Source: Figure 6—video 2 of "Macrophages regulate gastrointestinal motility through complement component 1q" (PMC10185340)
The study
The authors ask which cells make C1q in the mouse gut and what it does there, testing immune defence, the enteric nervous system and gut motility in mice with C1qa deleted in macrophages (C1qa∆Mφ: C1qa fl/fl crossed to LysM-Cre).

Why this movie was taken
It is the C1qa∆Mφ recording of a pair; Video 1 shows a C1qa fl/fl control. A colon from an adult male mouse was dissected, flushed with PBS, pinned in an organ bath of oxygenated DMEM at 37 °C and equilibrated for 20 min. Working outside the body removes gut-extrinsic signals. Greyscale camera video, one panel; no fluorescent marker is described. Methods give one image per 500 ms for 45 min (5400 frames); this file has fewer frames, and its playback speed and the portion shown are not stated. No clock is printed; the scale bar's length is not given. Which end is oral is not stated.

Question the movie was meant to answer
What contractions does the isolated C1qa∆Mφ colon make, how often, how fast and in which direction do they travel, and how do they compare with the control?

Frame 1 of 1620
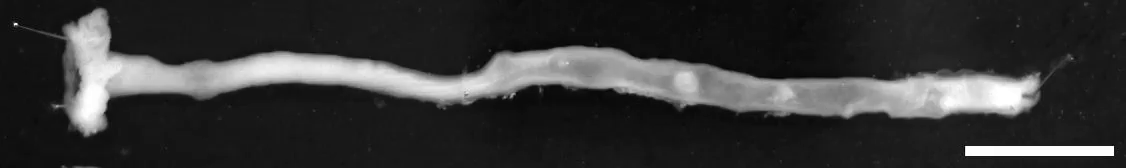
This isolated C1qa∆Mφ colon still carries its own motor machinery: an inner circular muscle layer that narrows the tube, an outer longitudinal layer that shortens it, pacemaker interstitial cells of Cajal, and the enteric neurons between and beneath the muscle layers. From other work, wall stretch and mucosal stimuli activate enteric sensory neurons. These drive excitatory motor neurons (acetylcholine, tachykinins) on the oral side and inhibitory ones (nitric oxide, purines) on the anal side, and colonic migrating motor complexes sweep along the tube. Gut macrophages lie close to these neurons, so the experiment asks whether losing their C1q changes the rhythm, speed or direction of contractions once brain, spinal and hormonal input is gone. None of these cells can be resolved here; wall movement is the readout.

At this moment the colon is in two states. The half attached to the bulky pinned tissue is narrow and densely opaque, as expected if circular muscle is holding tone and the wall is bunched and thick. From mid-colon onward the tube is wider and translucent, probably relaxed and filled with fluid, with a few bright clumps that may be residual contents or mucus. Regional differences in wall thickness could also contribute, and one frame cannot tell sustained tone from a passing wave.

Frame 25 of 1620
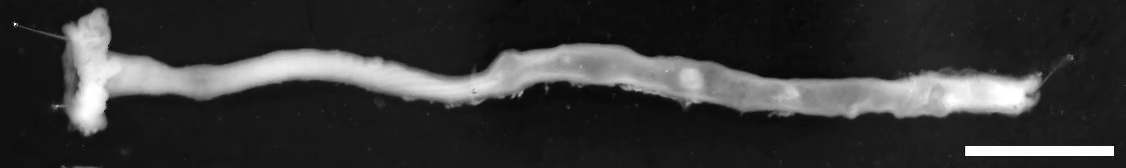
The colon holds its two states without launching a propagating contraction. The narrow, opaque half stays narrow, the wider half stays open, and the border between them makes no lasting advance. This favours sustained circular muscle tone or a regional difference in wall thickness over a fast passing wave, though the interval is too short to exclude a slow one.

The middle of the colon is not still. The tone border and the round clump beyond it shift together by a fraction of the clump's width, then return, more than once, while both pinned ends stay put. Because wall and clump move as a unit, the clump is not being propelled along the lumen. Small alternating length changes, probably by longitudinal muscle with pacemaker-driven or local enteric input, could shuttle the tube this way; bath flow could also rock it. No migrating motor complex is visible yet, so this quiet stretch says nothing about the effect of losing macrophage C1q.

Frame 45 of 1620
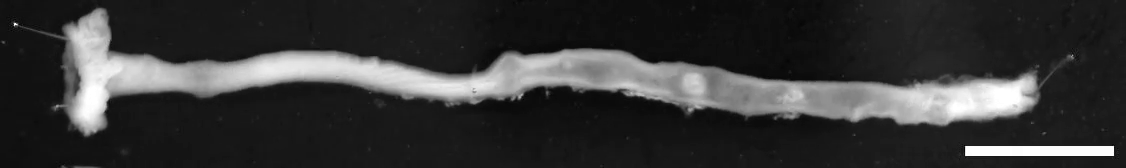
The colon still launches no propagating complex, but the segment next to the free-standing pinned end, away from the bulky tissue, makes a brief, clear shortening, probably a longitudinal muscle twitch. By frame 37 the stretch between the second clump and that pin has shortened by about 7 percent and the bright terminal portion dips. The rest of the tube is drawn toward it, and the opaque half straightens as its slack is taken up. By frame 40 most of this has reversed, and by frame 45 the colon is nearly back to its starting shape.

The tone border, both clumps and a wall knob beyond them all move by nearly the same distance, about a third of a tube width, while the front of the terminal portion moves less than half as far. The shortening is therefore confined to the last part of the colon, and the wall from mid-colon onward is carried along as one unit. That pattern suggests a pull from the terminal segment and makes bath flow a less likely explanation, without excluding it.

No ring of circular constriction travels along the tube, so the clumps are not being propelled. Whether enteric neurons or pacemaker cells triggered the twitch cannot be seen.

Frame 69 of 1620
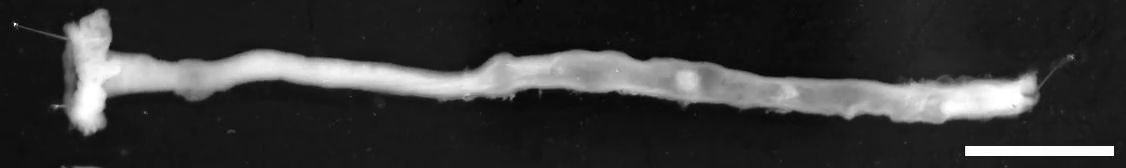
The narrow, opaque half now appears to be contracting actively along its length, rather than only being pulled from the far end. By frame 53 it is long and sinuous, and the tone border and both clumps have moved toward the free-standing pin. By frame 57 the border and clumps have swung back toward the bulky tissue, yet the opaque half is straighter. A passively pushed tube should bow more, so straightening while its ends approach implies real wall shortening, probably by longitudinal muscle. It partly relaxes by frame 61, then shortens again by frames 65 to 69.

With each shortening, a translucent segment near the bulky tissue rounds into a bulge, which subsides in between. Probably fluid displaced from the neighbouring opaque segment distends this more relaxed wall, though bunching could also widen it.

My earlier emphasis on pulling from the terminal segment was too narrow: both ends of the colon contribute. The repeated, reversible shortening fits pacemaker or local enteric drive, but no constriction travels along the tube.

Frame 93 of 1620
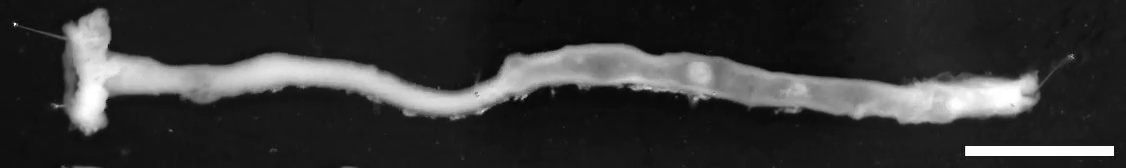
The opaque half now runs through a full, stronger cycle of shortening and release, rather than another small shuttle. At frames 73 to 77 it is nearly straight and at its densest, and the bulge near the bulky tissue is well rounded, about 40 percent wider than at rest. This fits longitudinal muscle shortening the segment and bunching its wall, with fluid pushed into the more relaxed bulge.

By frame 82 the opaque half arches sideways while the tone border has hardly moved, so the extra length comes from its own wall lengthening between two nearly fixed ends. The arch flattens by frames 85 to 88. By frame 91 the slack is thrown into a deep loop on the opposite side, just before the tone border, and the bulge is collapsing. By frame 94 the loop is much shallower. The adjoining translucent wall brightens modestly around frame 73 and stays somewhat dense until 88, then clears as the loop forms. Mesenteric remnants come into view along one edge at frame 91, so the tube also rolls as it lets go.

Shortening first, then slack appearing progressively nearer the border, could be a weak motor complex moving away from the bulky tissue. No clear constriction ring is seen and the clumps end near where they started, so passive buckling of a relaxing, pinned tube remains possible.

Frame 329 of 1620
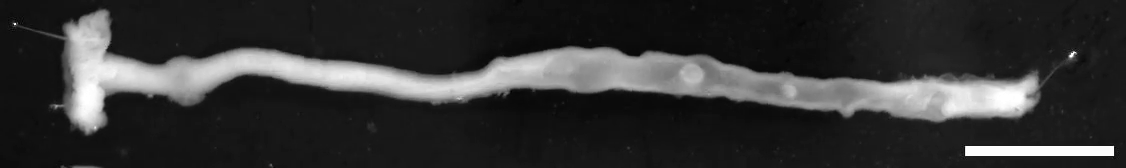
The colon now fires a coordinated contraction twice, about 90 frames apart, and is entering another, so this is already a repeating motor pattern. In the first, the opaque half straightens by frame 151 with its bulge rounded, arches near the bulky tissue by 157, and by 160 the first part of the translucent half turns densely bright. It releases within about 10 frames. In the second, the opaque half is nearly straight by 229 to 237, arches by 244 to 247, and tapers slightly at the tone border by 250, when the adjoining translucent wall is dense and bright. By frame 259 that wall is translucent again and the opaque half has slackened into a deep loop, which shrinks by 271. From frame 280 to 310 the wall is nearly quiet. By 322 to 329 the opaque half is straight and the bulge is round once more.

The dense mid-colon wall becomes slightly wider rather than narrower, so its density fits wall bunched by longitudinal shortening at least as well as a circular squeeze. In each round the opaque half is densest before the translucent half brightens, which suggests activity passing away from the bulky tissue, probably under enteric drive.

My shuttling-only account of the early frames was incomplete. Both clumps sit near their earlier positions by frame 310, so there is no net propulsion. Any effect of lost macrophage C1q still requires the control.

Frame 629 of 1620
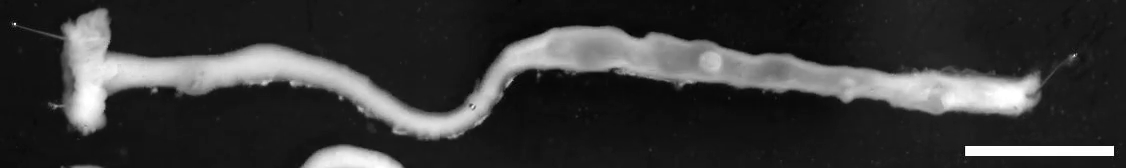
The colon repeats its coordinated contraction four times, at about frames 337, 436, 529 and 616, keeping a rhythm of 87 to 99 frames, and one of these contractions propels contents. From frame 523 to 535 the second clump is carried steadily toward the free-standing pin by about one and a half tube widths, until it lies beside the wall knob, where it stays to frame 629. As it travels, the stretch of wall just before the first clump narrows by about 15 percent and the pocket between the two clumps swells, as expected if circular muscle is squeezing fluid and contents forward. The first clump also ends nearly one clump width nearer the pin, measured against a mesenteric remnant that has not moved.

The frame 616 round shows the sequence well. The opaque half straightens and its bulge rounds by 601, it arches near the bulky tissue by 607 to 613, a neck tapers near the tone border, and dense brightness fills the translucent wall by 616. By 622 to 628 that wall is translucent and the opaque half has slackened into a deep loop. This round does not move either clump further.

Long quiescence, an ordered contraction away from the bulky tissue, and forward movement of contents fit enteric neurons recruiting both muscle layers in a migrating complex better than small pacemaker-like twitches. No neuron is seen, so this remains an inference.

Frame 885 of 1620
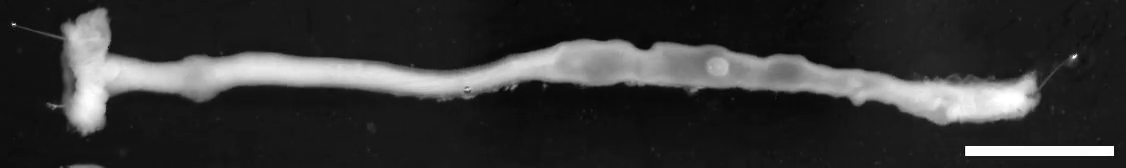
The colon fires its coordinated contraction twice more, at about frames 724 and 817, and is starting another as the interval closes, which supports a recurring enteric motor program over isolated spasms. In the first, the opaque half straightens by frame 709, throws a tall arch that reaches its end near the tone border by 721, and the adjoining translucent wall is bright from 721 to 727. In the second, the opaque half is straight by 799 with the bulge rounded and the first clump drawn slightly toward the bulky tissue. Its slack first bows out beside the bulge at 808 and reaches mid-segment by 814. A thin neck then forms near the tone border, and the translucent wall is densely bright by 817, with the clump shifted toward the free-standing pin. The bow moving along the opaque half before the translucent half brightens strengthens the case for travel toward that pin, although a bow in a pinned tube is an indirect sign.

By frame 827 the wall has relaxed and the clump has returned, so these rounds give no lasting propulsion. The opaque half bows less deeply on release than at frame 629. It stays fairly quiet until it begins to straighten by frame 885. The rounds are 108 and 93 frames after the ones before, close to the earlier spacing. Whether lost C1q affects that spacing remains undetermined without the control.

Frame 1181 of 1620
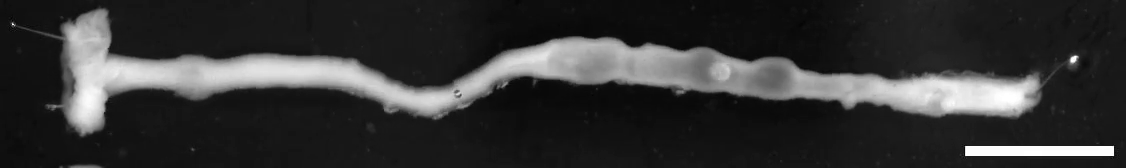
The colon keeps firing its strong motor program, with four rounds at about frames 907, 1003, 1090 and 1174. They are 84 to 96 frames apart, so the rhythm is steady. In the 1090 round the opaque half throws a tall arch by 1081 to 1084, then a thin neck marks the tone border and the adjoining translucent wall is dense and bright. The stretch just before the clump narrows by about 14 percent, probably from circular muscle squeezing, and the pocket beyond the clump widens by about a fifth, distended by displaced fluid. The tube nearer the free-standing pin stays narrow, as if holding tone against this push. The clump is carried forward to the edge of the swollen pocket by 1093, then slips back by 1101 as the squeeze lets go.

After a quieter stretch, the opaque half straightens by frame 1159 with its bulge rounded. At frames 1168 to 1171 it arches, first near the bulky tissue and then nearer mid-colon, while the wall at the border tapers. The squeeze peaks at frame 1174, as dense as the one at 1090, and the same far pocket swells again. By frame 1181 the opaque half has slackened into a loop.

Each round therefore moves fluid and the clump forward but loses the gain on relaxation, consistent with a narrowed outlet downstream. Only the control can tie this rhythm to lost macrophage C1q.

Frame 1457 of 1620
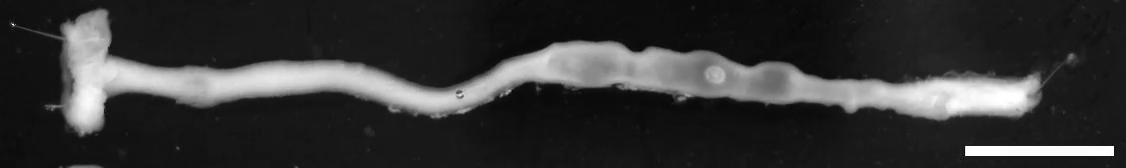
The colon is still firing its motor program late in the recording, so the isolated enteric circuitry and muscle have not run down, but its strength now varies from round to round. Rounds at about frames 1258, 1354 and 1441 keep the spacing at 84 to 96 frames. The 1354 round is strong: the opaque half arches by 1351, the translucent wall turns dense and bright, and the pocket beyond the clump swells. The 1258 and 1441 rounds are weak, with the same shortening but little brightening. A weak squeeze presumably reflects fewer muscle cells or motor neurons recruited, since the rhythm itself does not slip.

From frame 1365 to 1411 the wall is nearly quiet, with a deeper notch between the first two translucent pockets, probably local circular tone. By frame 1423 the opaque half begins to straighten and draws the clump toward the bulky tissue, as expected if longitudinal muscle is shortening. By 1435 it bows near the bulky tissue and the bulge is well rounded. No dense squeeze or thin neck follows, and the far pocket does not swell. By frame 1444 the opaque half has slackened into a deep loop and the clump is returning; the loop has largely flattened by 1457.

The deep loop after a weak squeeze shows that shortening and release of the opaque half can occur without a full squeeze beyond it. Shape and clump position again nearly match the earlier state, so there is no clear net propulsion.

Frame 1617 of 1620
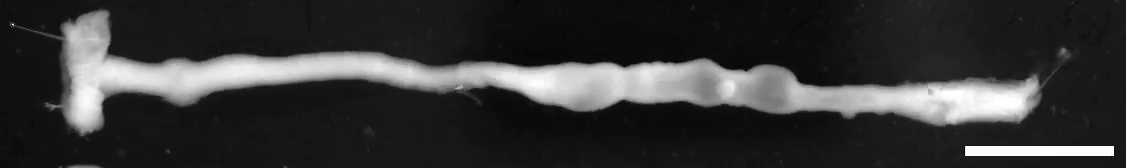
The colon completes one more round of its strong motor program and the recording ends during the next. At frame 1525 the mid-colon wall is dense and bright while the opaque half arches, probably already lengthening; by 1537 the wall is translucent again. After near-quiescence to 1583, the opaque half straightens by 1594. By 1606 it has narrowed near the tone border, its bulge is rounded and the clump is drawn toward the bulky tissue. By 1617 dense brightness fills the first translucent pocket and reaches the second, and the clump has moved back past its resting place toward the free-standing pin.

The first pocket is slightly wider when dense, so longitudinal bunching probably contributes there. The stretch beyond it narrows by about a tenth, and the pocket beyond the clump swells by about a sixth, which fits a circular squeeze pushing fluid toward that pin. The order, shortening of the opaque half before squeezing of the translucent half, is the same as in the earlier rounds and is what enteric circuits could produce. Speed remains unresolved, because the arch and the squeeze are different signs at different places.

The two squeezes are about 92 frames apart, so the rhythm of roughly 90 frames holds to the end. Lasting propulsion in this final event cannot be judged, and any C1q effect needs the control.

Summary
The isolated colon kept its two muscle layers, pacemaker cells and enteric neurons, and generated a recurring motor program without input from brain or body. Eighteen rounds occur, 84 to 108 frames apart and averaging 91, the first weak and the last cut off by the end of the file. In each round the opaque half shortened and straightened and the bulge near the bulky tissue swelled. The slack then bowed out along the opaque half, and in most rounds the wall beyond the tone border turned dense. The opaque half then slackened, often into a loop (73–91, 250–259, 616–628, 1174–1181).

The dense first pocket grew slightly wider, so longitudinal bunching contributes; narrowing of the stretch beyond it and swelling of the far pocket point to a circular squeeze. Rounds at 1258 and 1441 were weak, but the rhythm held. Ordered shortening, squeeze and release fit neural recruitment of both layers, but neurons and pacemakers were not seen.

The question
Partly answered. This C1qa∆Mφ colon makes about one complex per 91 frames. The control file has the same number of frames and shows 11 rounds, about one per 155. If both files span 45 minutes, that is one per 2.5 against 4.3 minutes; published isolated mouse colons give one per 1–3 minutes (PMC4021129). Activity begins in the opaque half and reaches the translucent half later, so it travels toward the free-standing pin. The bulky tissue is probably caecal, and in the control pellet-like masses lie in the half near the free-standing pin and are shifted toward it, so travel is probably oral to anal in both. From first shortening to the mid-colon event takes a median of about 14 frames here and 20 in the control, with overlapping ranges and different landmarks, so a speed difference is not established. One colon per genotype, and pellets in the control only, mean the higher rate cannot be assigned to C1q loss without replicates.

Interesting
1. Propulsion was stepwise. In the round near 529 the second clump moved about one and a half tube widths toward the free-standing pin, and the first clump gained nearly one clump width, while a mesenteric remnant and wall knob stayed put. Later rounds pushed the first clump forward but it slipped back. High confidence in the movement, low in why only one round succeeded. Test with an inserted pellet and luminal pressure.

2. The resting wall before the free-standing end narrowed steadily by about 30 percent over the recording, while the pocket next to it widened by about 15 percent. Rising circular tone may form an outlet that defeats later propulsion. High confidence in the narrowing, low to moderate in the cause. Test with nitric oxide synthase blockade and a nitric oxide donor.

3. Shortening of the opaque half preceded the mid-colon event in every round, and deep loops followed even weak squeezes, suggesting that the two are recruited separately. Moderate confidence in the order, low in the layers. Test with calcium imaging of both layers, with tetrodotoxin to separate neural from muscle drive.

